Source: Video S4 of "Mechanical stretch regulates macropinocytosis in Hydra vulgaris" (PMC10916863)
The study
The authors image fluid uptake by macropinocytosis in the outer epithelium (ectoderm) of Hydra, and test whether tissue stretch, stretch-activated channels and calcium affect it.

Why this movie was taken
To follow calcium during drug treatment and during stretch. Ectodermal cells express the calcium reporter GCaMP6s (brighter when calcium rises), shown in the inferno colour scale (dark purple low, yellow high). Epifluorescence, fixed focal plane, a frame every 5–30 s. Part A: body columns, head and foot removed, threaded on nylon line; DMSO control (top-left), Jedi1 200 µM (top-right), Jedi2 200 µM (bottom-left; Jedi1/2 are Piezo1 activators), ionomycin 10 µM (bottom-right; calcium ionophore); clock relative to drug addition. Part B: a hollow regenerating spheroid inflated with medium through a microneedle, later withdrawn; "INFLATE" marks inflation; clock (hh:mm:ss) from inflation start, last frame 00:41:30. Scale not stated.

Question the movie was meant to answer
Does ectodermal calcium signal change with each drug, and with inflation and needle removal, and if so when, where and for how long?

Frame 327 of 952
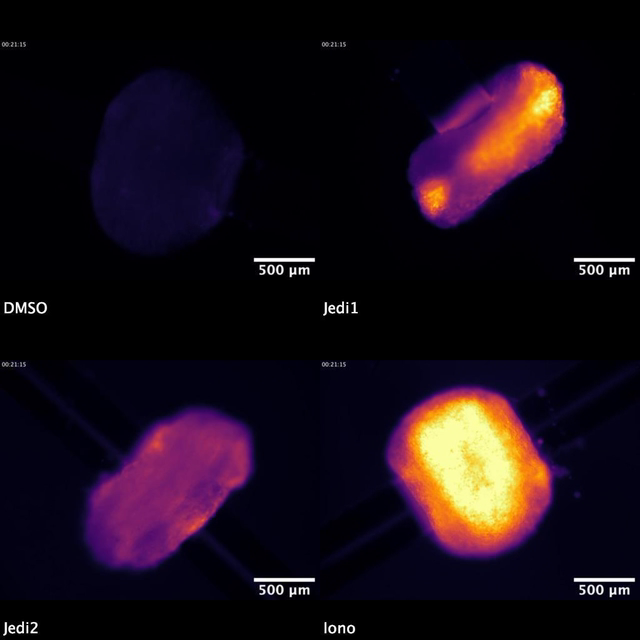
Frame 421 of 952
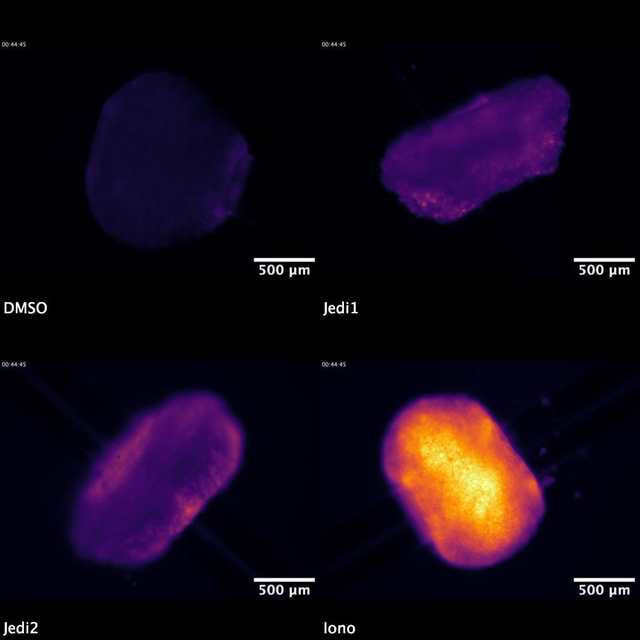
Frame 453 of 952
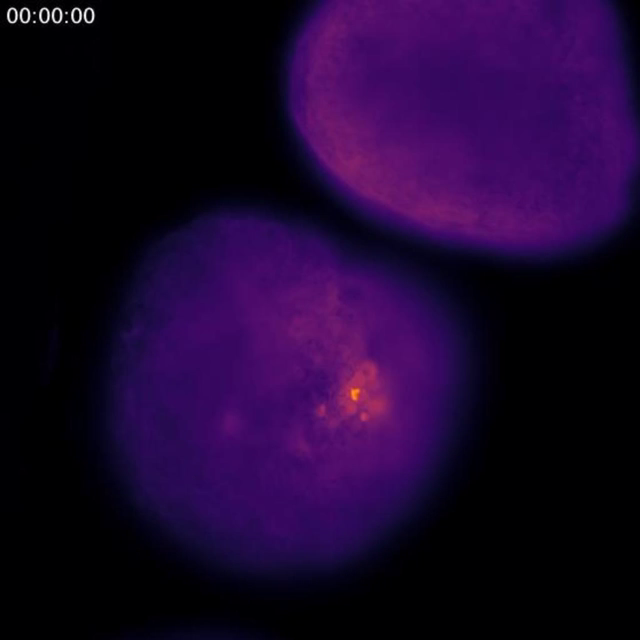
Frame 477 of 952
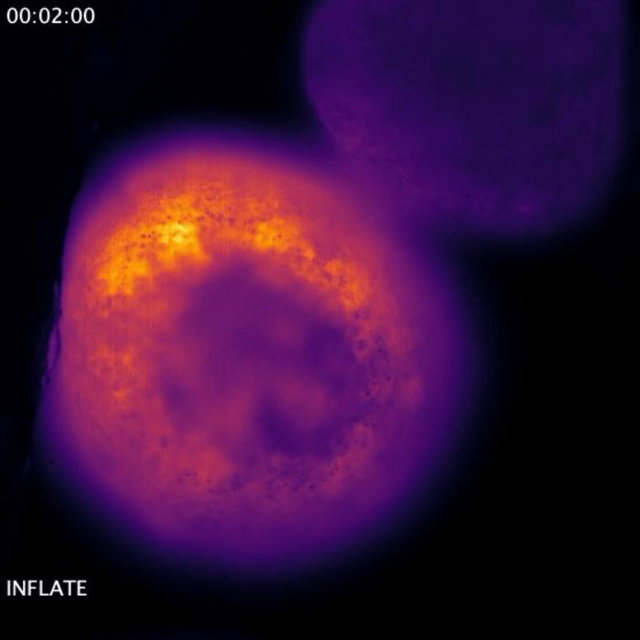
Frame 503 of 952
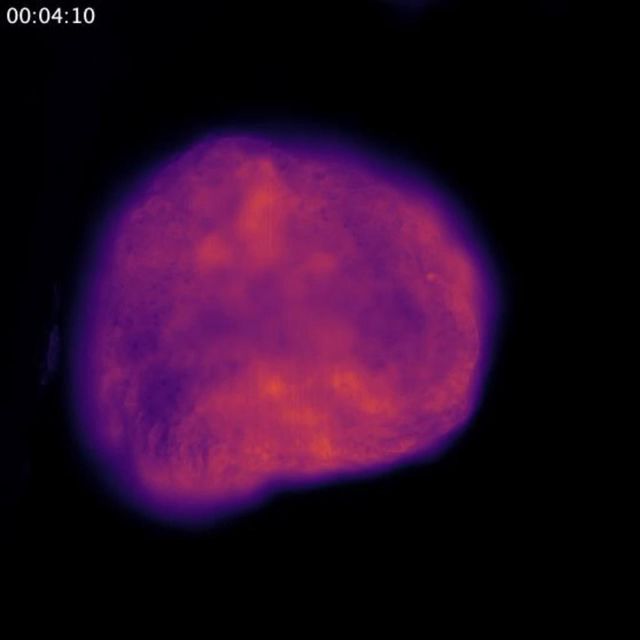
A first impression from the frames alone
Small dark round holes pepper the calcium-high ectoderm during inflation and may be macropinosomes or other vacuoles. In close-up at 0:40 and 2:00, many small, sharp, dark round spots stand out against the bright GCaMP6s signal. They lie in a band around the facing region. The notes say macropinocytosis is not visible and do not mention these spots. A cytosolic reporter is excluded from vacuoles, so fluid-filled macropinosomes would look like this. At 0:00, ring-like bodies with dark centres surround the bright cluster and could belong to the same class. The spots are much less obvious in the equally bright sheet at 17:30, where the texture is bright blobs. If they are macropinosomes, this movie carries a readout of the uptake process alongside calcium. Nuclei, reporter-negative nematoblasts or interstitial cells, and stretched cell junctions are real alternatives. A bright background could also simply reveal spots that are always there.

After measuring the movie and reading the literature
Dark specks in stretched Hydra skin
In one inflated Hydra tissue ball, small dark specks about 4 micrometres wide can be seen in the glowing outer layer and round ones become more common late in inflation, but because the focal plane is sweeping across the tissue the movie cannot tell whether they form, enlarge or merely come into focus, or what they contain.

Identity and timing cannot be settled from this movie: there is no fluid, membrane or nuclear marker and no z-stack, and there is one inflation event. What can be said follows.

As the Hydra spheroid inflates, its calcium-bright outer layer shows dark specks, about 10% dips some 4 um wide, in a band round the dark facing region. Patches of the speckled texture can be followed for about a minute as the tissue moves (101 of 125 chains), so the texture is not frame noise. A plain blob count, however, is no higher than in phase-randomised texture. The better evidence for holes is shape and sign: round dark spots go from 8 against 8 round bright ones at 0:00 to 20-26 against 9-16 at 1:30-2:10. That excess is absent at 17:30 (66 dark, 83 bright), in partial agreement with the first reader.

So the simplest dismissal, that a bright background reveals specks that were always there at the same density, is not supported. My earlier flat density came from a circular mask, and dimming a late frame leaves 30 of 32 spots. Yet it is also not shown that holes form with stretch. The focal plane is fixed, and the sharp band sweeps from 66 to 96 px as the body area grows by half. Spots picked early fade later, spots picked late were fainter before, and bright specks behave alike. Different tissue is in focus at each time. I favour a focus sweep over existing reporter-excluding bodies (about 55%), with formation or enlargement under stretch next (about 30%) and texture or compression last (about 15%).

Macropinosomes fit in size and roughly in density: 9-13 round holes per 10,000 um2 against about 15-16 in intact animals after 20 min dextran and 25-95 in body columns. Other vacuoles, gaps or interstitial cells fit too. Open cups do not, since inflation depletes them. The early rings are larger, about 14 um in the one measured.

The paper prints the speckled border in Fig 4C unmarked and plots only mean intensity; the text read, the supplement and the searched review file do not mention it. The nearest paper opened is the source itself, with its dextran vacuoles. What remains new is an unidentified negative-contrast texture in a calcium reporter, seen once. I score it low.

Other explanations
By timing: (A) focus sweep over existing bodies, about 55%, above. (B) Vacuoles or intercellular gaps that form or enlarge with stretch, about 30%. For: round dark excess from 1:30, absent at 17:30. Against: no single hole was seen to open; one event; the paper reports cups depleted by inflation (Fig 3C). (C) Texture, compression or lookup-table effect, about 15%. For: all-shape counts fall below phase-randomised texture. Against: patches persist as tissue moves, and a speckled border is printed in Fig 4C, though from the same data.
By contents (may mix): macropinosomes about 25%. For: roughly 2.5-3 um by eye in Fig 1F, about 3-7 um in S1B; round-hole density 9-13 per 10,000 um2 is close to 15-16 in intact animals after 20 min dextran (Fig 2D) and below body columns at 15-60 min, about 25-95 (Fig 1G). Against: density is not diagnostic, no formation or fluid seen. Open cups under 10%: cups fall with inflation while holes rise. Nuclei about 10%: no marker; spots are smaller than expected. Interstitial cells or nematoblasts about 25%: clustering fits, untested. Other vacuoles or gaps make up the rest.

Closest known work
Nearest: PMC10916863 (opened; source): same tissue, dextran-filled vacuoles; what is left is only an unmarked negative-contrast texture in GCaMP6s, with no identity. PMC7032929 (opened, passages): macropinocytosis in anthozoan tissues, vesicles 350-600 nm, much smaller. PMC7452734 (opened, passages): cites the same ectodermal GCaMP6s line; passages returned do not mention vacuoles. PMC5576072 (opened, passages): LifeAct-GFP Hydra ectoderm; no such spots in passages returned. PMC4329815 and PMC6169148 (abstracts in search only, not opened): macropinosomes as visible or phase-lucent vacuoles. No paper found that reads Hydra macropinosomes as holes in GCaMP, in a limited open-access search.

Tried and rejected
Optical flow failed beyond 10 s; replaced by patch matching with a null. The in-focus density of a check was circular (mask from the same filter) and is replaced by the annulus count of a check, which overturned my first statement that density is unchanged. The strict count of a check (8 dark at 0:00, 20 at 2:00, 31 at 2:10), which I had first set aside, points the same way as a check. Rising contrast of spots picked at 1:50 is a selection effect, because early-picked spots fade forward. Part A is too coarse (500 um about 60 px; 5X 0.16 NA). The neighbouring uninflated spheroid is dim and blocky, not usable as a control.

